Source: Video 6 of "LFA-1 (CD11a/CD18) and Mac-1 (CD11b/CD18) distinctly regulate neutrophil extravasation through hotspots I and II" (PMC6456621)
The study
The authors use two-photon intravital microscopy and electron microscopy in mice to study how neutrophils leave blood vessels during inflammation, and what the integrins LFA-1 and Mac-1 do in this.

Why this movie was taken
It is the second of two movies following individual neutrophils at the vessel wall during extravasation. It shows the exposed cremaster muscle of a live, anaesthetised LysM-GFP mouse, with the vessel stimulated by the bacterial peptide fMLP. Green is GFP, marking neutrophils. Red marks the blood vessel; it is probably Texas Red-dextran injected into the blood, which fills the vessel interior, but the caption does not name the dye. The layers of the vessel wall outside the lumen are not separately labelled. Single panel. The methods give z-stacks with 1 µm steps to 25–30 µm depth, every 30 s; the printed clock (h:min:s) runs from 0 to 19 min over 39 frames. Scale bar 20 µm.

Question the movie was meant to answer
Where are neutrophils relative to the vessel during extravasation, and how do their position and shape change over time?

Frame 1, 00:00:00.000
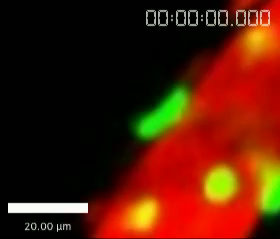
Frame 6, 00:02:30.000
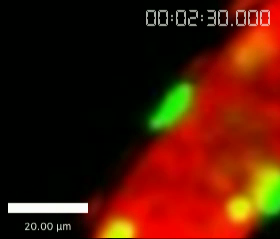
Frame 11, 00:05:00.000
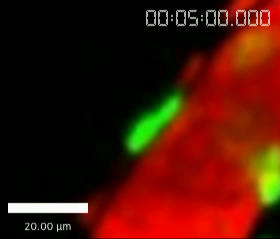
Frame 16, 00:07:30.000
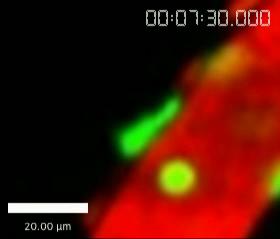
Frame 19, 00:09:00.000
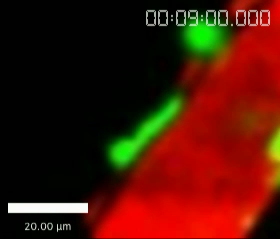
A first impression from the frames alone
One end of the wall neutrophil stays at almost the same wall point from the start, whichever end is called the front. Seen: the end nearest the faint dye strip stays within roughly 1 µm from about 05:00 to 17:30, and within about 3 µm from 00:00. It does so even during 00:00-03:30, when the notes first read it as the front. Body mass flows to and from this point while the other end does nearly all the travelling, giving lengths between about 14 and 23 µm. Inference: the cell may be pivoting on one persistent tether, such as a uropod held in its exit pore, an integrin adhesion or a gap in the outer wall, so the apparent polarity reversals may be mass shuttling on a leash. Established: elongated, LFA-1-dependent neutrophil uropods held at the vessel during extravasation have been described (Hyun et al., J Exp Med 2012), which makes a uropod tether plausible. A stay of 17 min or more with repeated refilling would be a long version.

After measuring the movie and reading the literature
Neutrophil tail stays put while body shuttles
One white blood cell just outside a mouse blood vessel shifts along the wall at first, then for about twelve minutes keeps its thin end near one spot while its body stretches away and comes back.

What fixes the cell end could not be tested: the movie has no wall label, integrin block or z-stack. The claim concerns one neutrophil in one movie.

A neutrophil just outside an fMLP-stimulated cremaster venule was said to keep one end at nearly the same wall point from the start. This holds for the later part only. From 05:00 to 16:30 the strip-side end stays within 1.5 µm of its median in 22 of 24 frames and within 1 µm in 18 of 24, with no net trend. Its SD is 0.88 µm against 2.72 µm for the other end; the ratio is 3.1 (2.2-4.3). A landmark, the dye strip, has SD 0.65 µm. Meanwhile the cell varies from about 13 to 23 µm, and its mass returns to the tip at 12:00-13:00 and leaves again. By eye the shaft remains until 17:30, when a second neutrophil spoils tracking.

Before that the end lies about 3 µm further along and moves with the other end (r = 0.90), then shifts 3-4 µm between 04:00 and 05:30. So one leash from the start is not supported.

Several measurements count against a sharp story. The far/tip ratio is similar early and late (2.7 and 3.1), the early tip spread is no larger than in late windows of equal length, and the slope intervals overlap slightly. The far end moves more in only 13 of 23 late steps. The early/late difference is mainly one shift.

The likeliest reading (about 65%) is a retained uropod with repeated elongation and recoil. Adhesion, uropod identity and wall layer are inferred. A bounding pericyte pocket, ordinary crawling with one reversal, and out-of-plane geometry remain possible.

In the other movies, one cell in Video 10 shows the same: tail SD 0.45 µm against 3.24 µm for the other end in 19 frames. Video 7 looks consistent by eye. That is one measured case in five movies opened.

The source paper states the general behaviour: the trailing edge is attached to the basement membrane while the cell repeatedly lengthens until it is retracted, and one cell stayed elongated for over 20 min. Fig. 3d shows this very cell, but as embedment and crawling, untracked. PMC10431918 also reports delayed detachment with elongation, and PMC13694715 gives about 12 min as usual for wild type, so the duration is unexceptional. What is left is small: one embedded cell whose late back-and-forth movement looks tethered.

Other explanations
1. Confinement: a sub-endothelial or pericyte pocket that ends near the strip bounds the cell end. About 15%. FOR: the furthest tip position in usable frames (+4.2 µm) is near the strip's lower edge (mostly +3 to +6); the paper places these cells between endothelium and pericytes. AGAINST: after 05:30 the tip stays about 4 µm short of the strip even when the body returns. Untested: no wall label.
2. Ordinary crawling, one reversal, and a slowly retracting tail without a special anchor. About 15%. FOR: coupled ends before 05:30 (r = 0.90), the single 3-4 µm shift, and back-and-forth crawling described by the paper. AGAINST: no net tip movement (-0.03 µm/min) over 24 frames with 4-6 µm far-end steps.
3. Projection or focus: a tail leaving the plane, giving a false fixed tip. About 5%. FOR: one panel, no z information, tip dims. AGAINST: two edge definitions agree (SD 0.88 and 0.77). Cannot be excluded without the stack.

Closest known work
Nearest: PMC6456621 (source, opened): trailing edge attached, repeated lengthening, Video 10. Differs: there the leading edge is in the interstitium; the Video 6 cell is described only as embedded and crawling. Left as new: only that this one embedded cell shows it along the wall.
PMC10431918 (opened, passages): delayed uropod detachment and marked elongation of extravasating neutrophils, citing agreement with Hyun 2012; CD31 promotes release. Same kind; no fixed-tip tracking in the passages read.
PMC13694715 (opened, passages): wild-type neutrophils remain attached at the exit site about 12 min, about 80% of GPR84-null over 30 min. Same kind; TNF, and after breaching the pericytes.
PMC9672103 and PMC3448630 (opened, passages): abluminal motility and pericyte gaps; no tail tether found in the passages.
Hyun et al. 2012 could not be opened under the id tried; known only by citation.

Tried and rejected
- Fixed-threshold trackers: contaminated by touching cells; replaced by wall-axis profiles, a clean-frame subset and a local half-maximum edge.
- Tip jump to +7 µm at frames 35-36: merging with the second neutrophil; the green channel shows the shaft in place.
- Drift: subtracting strip position did not shrink the spread (frames 11-35: 1.63 before, 1.65 after; both inflated by frame 35). It shows no drift artefact but no improvement either.
- A clean early/late contrast in SD ratio: looked for and not found (2.7 and 3.1).
- Video 10 frames 20-24: the corrected tip shifts by up to 2-3 µm as the body swings, so the measured hold is frames 1-19 only; before that the tail drifts by about 1 µm, the left edge is partly cut by the frame, and the early registration is imperfect in y.
- Correction to my first report: MOESM12 is Video 9, not Video 12. Opened: MOESM6 (Video 3), MOESM8 (Video 5), MOESM10 (Video 7), MOESM12 (Video 9), MOESM13 (Video 10). Videos 11 and 12, which could hold more cases, were not opened (limit reached).

